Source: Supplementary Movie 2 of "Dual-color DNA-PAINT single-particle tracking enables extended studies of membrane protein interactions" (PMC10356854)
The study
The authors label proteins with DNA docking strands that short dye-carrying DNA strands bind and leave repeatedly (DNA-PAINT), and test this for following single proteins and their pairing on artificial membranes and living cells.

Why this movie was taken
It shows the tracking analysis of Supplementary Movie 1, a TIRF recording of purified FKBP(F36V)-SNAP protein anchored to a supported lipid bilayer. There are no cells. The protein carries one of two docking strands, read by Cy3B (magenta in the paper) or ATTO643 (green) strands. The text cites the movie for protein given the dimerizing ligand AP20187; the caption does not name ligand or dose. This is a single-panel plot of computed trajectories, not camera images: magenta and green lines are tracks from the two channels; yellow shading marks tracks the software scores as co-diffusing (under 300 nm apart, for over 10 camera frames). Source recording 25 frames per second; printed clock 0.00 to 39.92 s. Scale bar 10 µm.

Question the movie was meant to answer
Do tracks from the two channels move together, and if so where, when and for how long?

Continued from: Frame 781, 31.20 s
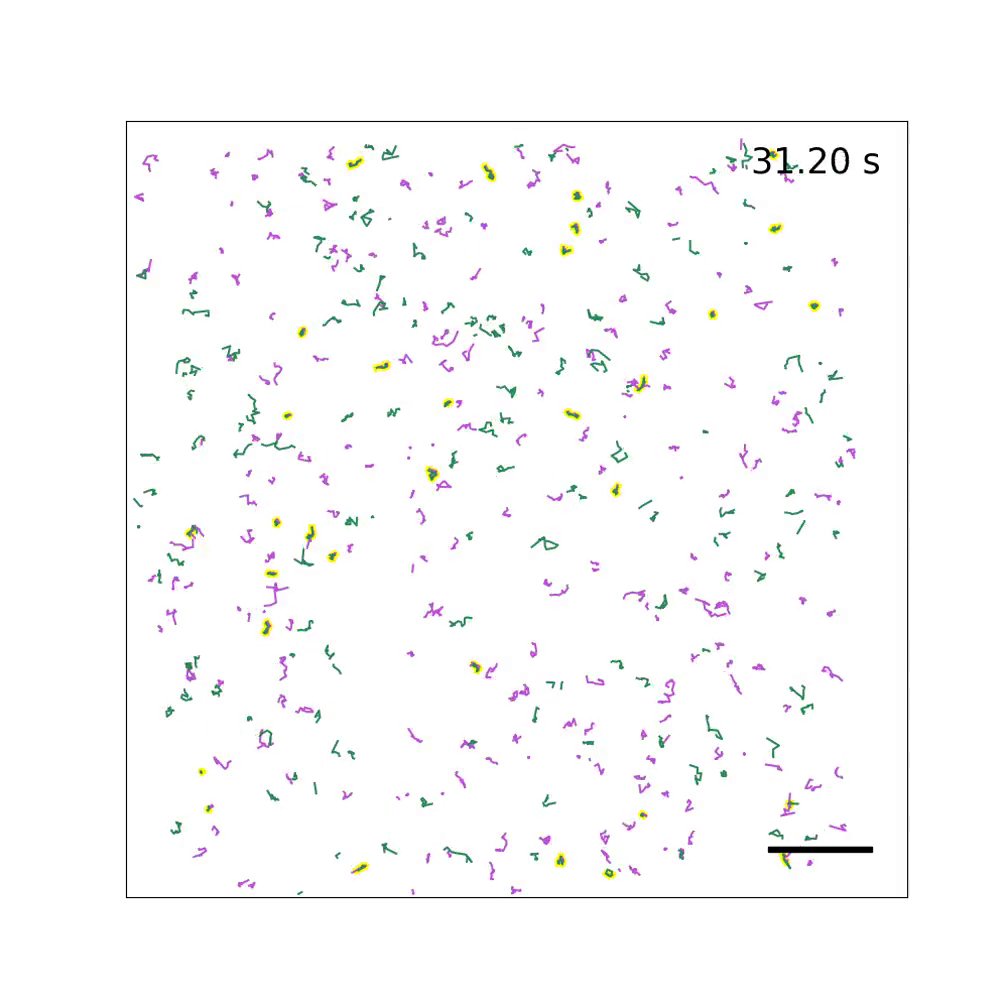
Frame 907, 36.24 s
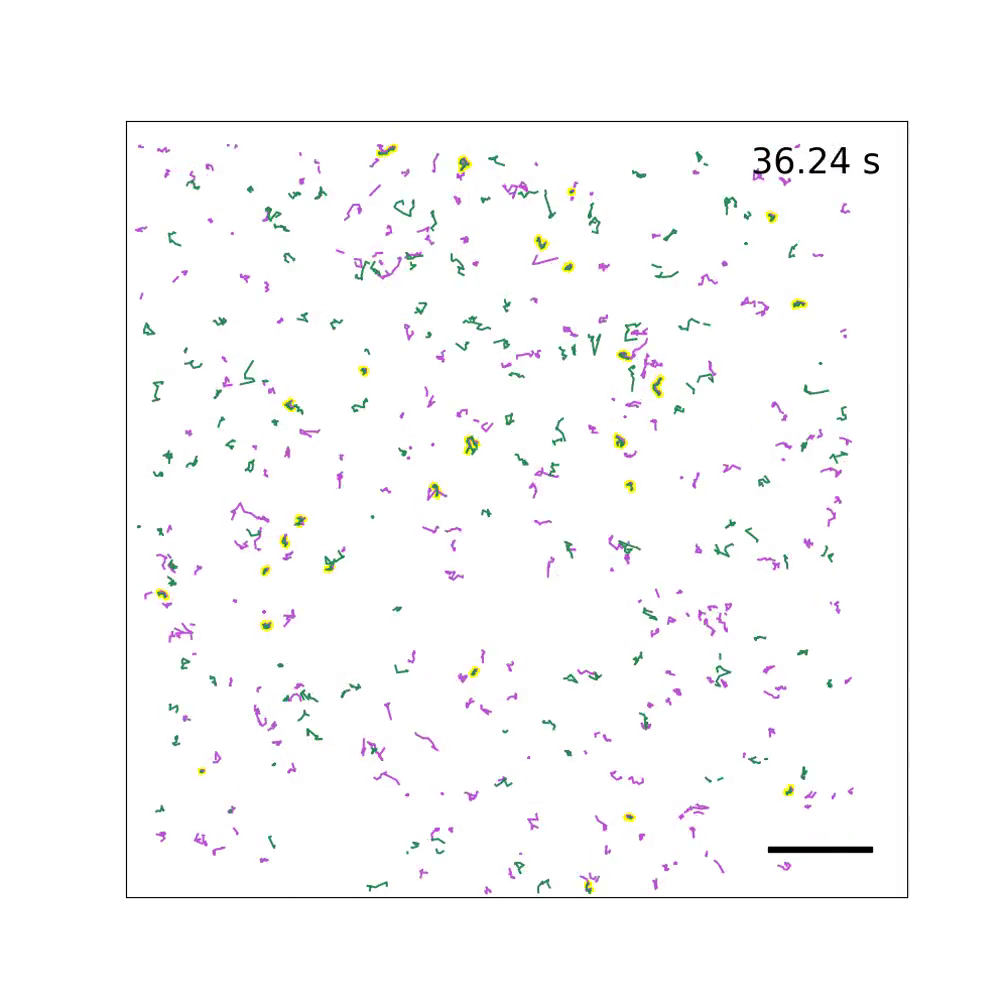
Many linked proteins keep diffusing together: about 20 of 32 marked Cy3B–ATTO643 pairs can be followed across this 5 s, still fitting mark lifetimes near ten seconds. One just right of centre drifts about 5 µm while marked, as a mobile, linked pair should.

Right of the upper centre, the single mark noted at 31.20 s resolves into two by 32.00 s. They end about 4 µm apart, supporting crowded tracking rather than lasting dimer loss. Two close pairs nearby also stay distinct.

The count holds near 32 until about 34.5 s, then falls to about 26, the lowest so far. Some losses near the lower edge may be proteins leaving the field. Others lie well inside it: the mark at the right that is gone by 35.36 s had been followed almost since the start, and one at the upper left is gone by 36.24 s. Dimer separation or dye exchange could contribute, but ATTO643 tracks are now about a quarter fewer than at the start while Cy3B tracks are nearly unchanged. A pair needs both dyes, so loss of usable ATTO643 strands or docking sites could by itself remove marks.

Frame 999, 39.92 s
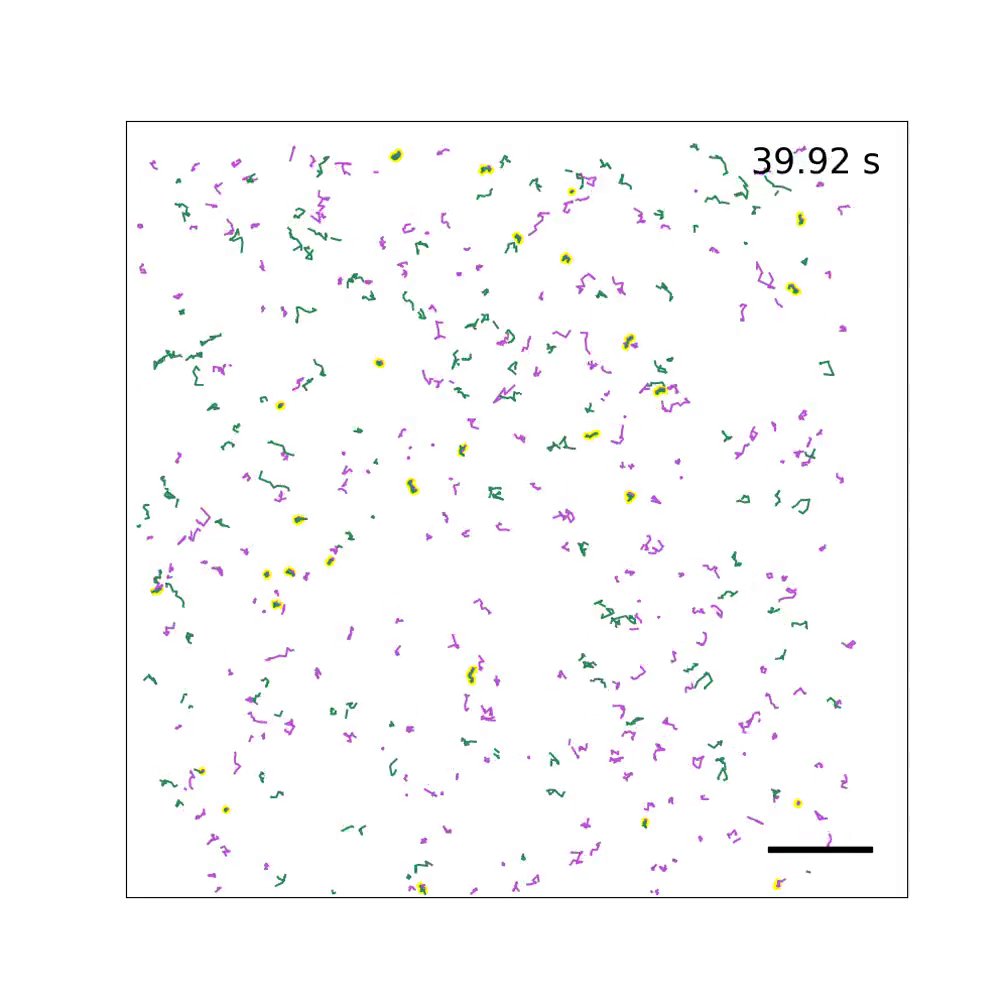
Most paired proteins stay linked to the end: about 23 of 26 marked Cy3B–ATTO643 pairs can be followed across this 3.7 s. With a few new marks near the lower edge and lower left, the count is about 28. The recent decline has stopped, although the population is about a third below its early 40.

Left of centre, two pairs close in, show a single mark from about 37.5 to 38.2 s, then separate to about 5 µm. This again fits dimers meeting by chance, though they could have swapped identities.

Mean mobility is about 0.27 µm²/s, as in the previous interval and somewhat below the earlier 0.3–0.4. Faster pairs may have left or lost their marks, leaving slower ones. A pair near the top stays fixed, and the pinned lower-left mark returns to the same spot after a gap, probably dye exchange.

Overall, lasting shared movement supports physical linkage. Attributing it to AP20187 needs a ligand-free control, and mark lifetimes do not give the ligand's off-rate.

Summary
FKBP(F36V)-SNAP proteins diffuse in a fluid bilayer. Exchanging Cy3B and ATTO643 strands keep them visible, and AP20187, if present, can bridge two into a dimer. By 0.08 s both channels held tracks, and by 0.40 s several hundred proteins were wandering without shared direction. A few dozen Cy3B–ATTO643 pairs were already marked, so their binding was probably earlier and was not seen. Close to 40 marks persisted to roughly 12 s, and many pairs moved several micrometres together. Pairs averaged about 0.3–0.4 µm²/s, against roughly 0.5–0.7 µm²/s for unpaired proteins. That near-twofold slowing is about what a second membrane anchor should cause, although slow movers also pass the pairing test more easily. Pairs that met usually separated again, each still marked, as expected if binding stops at dimers. The count slipped to about 34 by 17 s and about 26 at 36.24 s, ending near 28 at 39.92 s. ATTO643 tracks fell by about a quarter over the same time while Cy3B tracks hardly changed, so the decline in pairs may largely reflect lost ATTO643 labelling, with dimer separation or departure from the field also possible.

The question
The movie answers this partly. Some tracks from the two channels clearly move together: about 40 marked pairs at 4.40 and 10.00 s, falling to about 28 at 39.92 s. They are scattered but uneven, mostly in the upper and left areas and along the lower edge. They occur from the start to the end. Shared runs of nearly 5 µm, such as the one ending at 11.84 s, argue strongly for physical linkage. Just over half of the first 40 marks can be followed beyond 10 s, and a few beyond 30 s, if gaps of up to half a second are bridged; some of these may be swapped identities. Dye exchange and crowding interrupt marks, so binding and separation cannot be timed. Ligand dependence needs a ligand-free control.

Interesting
1. Pair mobility is mixed: some pairs cover 4–5 µm while a few stay fixed. One at the upper right diffused, stopped at about 4 s, stayed within about 0.1 µm until about 12 s, then diffused again, marked throughout. A bilayer defect that catches and releases pairs could explain this. I am confident of the stop and release, less of the cause. Varying lipid composition and anchor number, then fitting each track's diffusion, would test it.

2. Pairs are almost absent below and right of the centre for the whole movie, although both channels have tracks there. ATTO643 tracks are sparser there, but no sparser than along the lower edge, where pairs are common, so sparse labelling alone does not explain the gap. A local misalignment of the two channels beyond the 300 nm limit is a guess I could not confirm. I am confident of the pattern, unsure of the cause. Beads and a protein carrying both docking strands would map pair-detection efficiency.

3. Pairs decline by roughly a third, in step with ATTO643 tracks (about a quarter fewer) and not with Cy3B tracks (about 5% fewer). A pair needs both labels, so losing one dye's sites would remove pairs without any dimer separating. In other work, dye-generated reactive oxygen destroys DNA docking sites under illumination [PMC6321339]. I am fairly confident of the trend, less of the cause. Varying laser dose, and imaging a covalently linked dimer, would separate label loss from dissociation.

